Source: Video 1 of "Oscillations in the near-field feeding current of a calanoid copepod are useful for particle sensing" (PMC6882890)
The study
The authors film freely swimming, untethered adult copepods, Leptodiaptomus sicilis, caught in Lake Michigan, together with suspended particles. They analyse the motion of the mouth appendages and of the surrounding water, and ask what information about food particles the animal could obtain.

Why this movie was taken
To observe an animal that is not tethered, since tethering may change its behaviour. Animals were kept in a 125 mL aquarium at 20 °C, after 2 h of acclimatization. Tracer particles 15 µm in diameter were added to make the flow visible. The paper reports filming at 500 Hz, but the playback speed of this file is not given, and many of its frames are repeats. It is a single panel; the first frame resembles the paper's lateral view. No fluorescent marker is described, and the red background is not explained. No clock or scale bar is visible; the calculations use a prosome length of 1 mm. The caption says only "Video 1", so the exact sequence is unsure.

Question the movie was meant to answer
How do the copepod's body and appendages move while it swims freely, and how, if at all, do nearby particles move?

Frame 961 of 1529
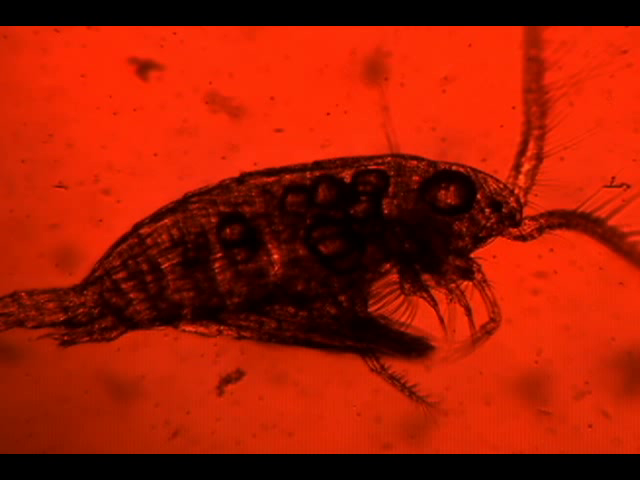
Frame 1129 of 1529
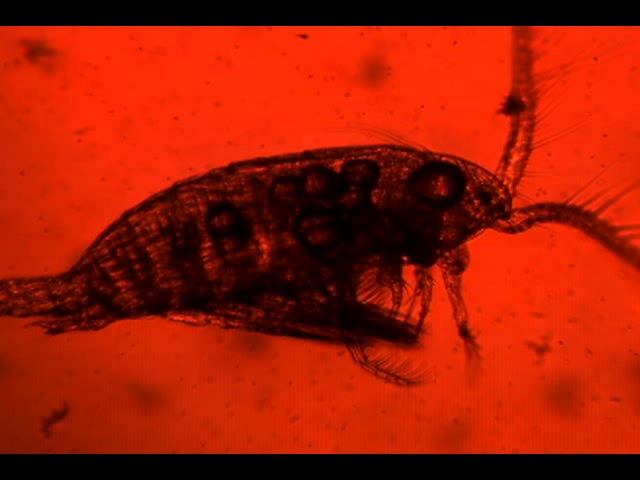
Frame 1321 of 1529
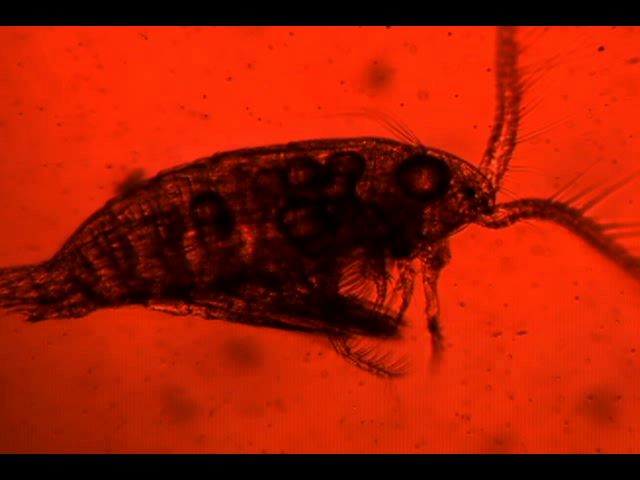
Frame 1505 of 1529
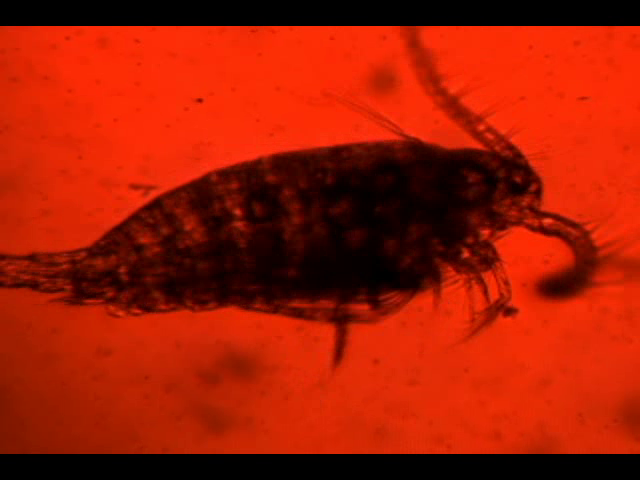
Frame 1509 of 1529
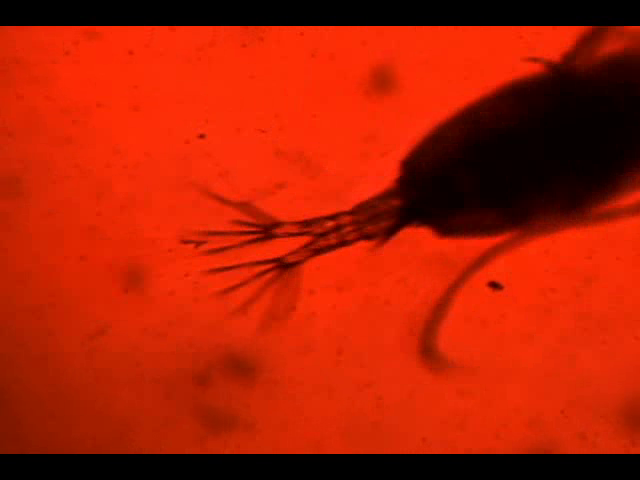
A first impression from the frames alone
Kicks and feeding strokes stay locked one to one at a shared faster rhythm. Seen across the notes: in both bouts the kicks repeat about every 12 frames and the feeding limbs shift from 14-15 frames to the same period. After the first bout the old rate returns. Inference: the swimming legs are not driven by an independent jump circuit here. A shared or coupled rhythm generator could recruit legs and maxillipeds into the feeding rhythm and raise its frequency. Mechanical interference between limbs is an alternative.

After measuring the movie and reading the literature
Copepod leg kicks lock to faster feeding strokes
In two short bursts, one free-swimming copepod kicked its swimming legs once per feeding stroke (8 of 8 kicks) while the stroke rate rose from about 34 to 41-45 per second; the first burst followed the capture of a large piece of debris, and a similar piece then appeared behind the legs.

A calanoid copepod beats its mouth limbs to draw water and food past it and keeps its swimming legs folded forward for jumps. In this movie the legs leave that rest position in two bouts before the final escape.

What could not be tested comes first. There is one animal, two bouts and eight kicks; the other two movies do not show the legs. Only every third frame was available. Nothing was recorded from nerves or muscles.

The observation holds. In quiet swimming the foremost feeding limb repeats every 14.7 frames and the legs stay within 8-13 degrees. In the bouts, 9 of 9 feeding intervals (10.3-12.6 frames) are shorter than every one of 52 quiet intervals. All eight leg kicks pair with a feeding stroke, seven within half a frame; the last kick of bout 1 lags by 1.5 frames, which is within sampling error but could be a loosening. After bout 1 the old period is back within a cycle. Changed playback is unlikely: debris keeps drifting without a step through bout 1, though bout 2 has no such check. The paper's 34 Hz at 500 frames per second matches 14.7 frames, which puts the bouts near 41 and 45 Hz.

Two points change the first reading. The spiny limb below the legs, probably the maxilliped, already beats in quiet swimming and only enlarges its stroke; the legs are the recruited limbs. And bout 1 has a likely cause. A large branched fleck is drawn in and lost among the limbs by frame 868, kicks start at about 892, a dark fleck appears behind the legs from 907 and is left behind by 928-934. Rejection is the best explanation there, although the fleck is hidden for about 40 frames. Against a general rule, a smaller fleck drew no kicks, and bout 2 shows no captured particle, starts as a particle appears at the antennule and ends in escape.

Is the lock active? In bout 2 the leg bundle starts down before the near maxilliped's back-stroke, and the legs ignore the small maxilliped beat in quiet swimming. A fixed phase through a rate change favours a shared or coupled drive. Pushing by other limbs is not excluded, and a common circuit goes beyond the data.

The paper reports only steady 34 Hz beating in text, figures and supplement. The nearest opened paper scores rejection in another calanoid and credits the feeding appendages. What is left as new is the legs' one-to-one part in it and the faster beat. Older film studies were not reachable.

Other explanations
1. Mechanical linkage (limbs or flow push the legs): about 25%. For: limbs overlap and the maxilliped swings far back just before each leg peak. Against: the bundle starts down before the near maxilliped's back-stroke in bout 2, the legs do not move with the small maxilliped beat in quiet swimming, and a pushed load alone should not quicken the foremost limb. Not excluded at this sampling.
2. Grooming of the legs by the maxillipeds: about 10% as main purpose. For: the maxilliped emerges past the leg tips (904, 928). Against: bout 1 follows a capture and debris leaves. Cleaning and rejection may be one act.
3. Locomotion or jump preparation: the head moves forward about 19 px over bout 1, in four steps, so thrust is real. As main purpose about 5% for bout 1 and about 40% for bout 2, which ends in escape.
4. Change of frame duplication or aliasing: below 5% for bout 1 (drift clock); about 5% for bout 2, which has no such clock.
5. Two independent rhythms that agree by chance: below 5%. Kicks every 12 frames against strokes every 14.7 would drift about 2.7 frames per cycle; none is seen. Independent rhythms of equal rate cannot be excluded from four cycles per bout.

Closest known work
PMC10571817 (opened by keyword and by a long passage; the nearest opened): high-speed video of the calanoid Paracalanus parvus. Same: beat frequency measured and rejection of captured particles scored and pictured. Differs: it says active rejection was mediated by the feeding appendages; the passages read say nothing of swimming legs or a faster beat during rejection. The figure of its rejection sequence was not seen. New here: legs taking part, one kick per stroke, with the stroke rate raised.
PMC6882890 (source, opened): same movie, 34 Hz baseline only.
PMC10336373 (opened by keyword): Centropages beat frequency and diatom-chain handling; cites shorter grooming events in another copepod; no leg locking in the passages seen.
PMC3356345 (abstract only): two beating modes of Acartia feeding limbs.
PMC12211559 and PMC10303694 (abstracts only): coordinated swimming limbs in crustaceans, no mouthpart link stated.
Older film studies of particle rejection in Diaptomus are leads from memory, not tested, and may already show the leg kicks.

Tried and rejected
Body registration drifted over the movie, so a head-region correction was added. Foremost-limb periodograms twice picked the second harmonic, so peak intervals were used. Two other debris tracks were too unsteady as clocks. A frame-difference check of Video 3 ran out of memory and was not repeated. Searches on grooming, mouthpart-leg rhythm coupling, rejection, microplastics and leg-feeding synchrony gave no paper on the locking.

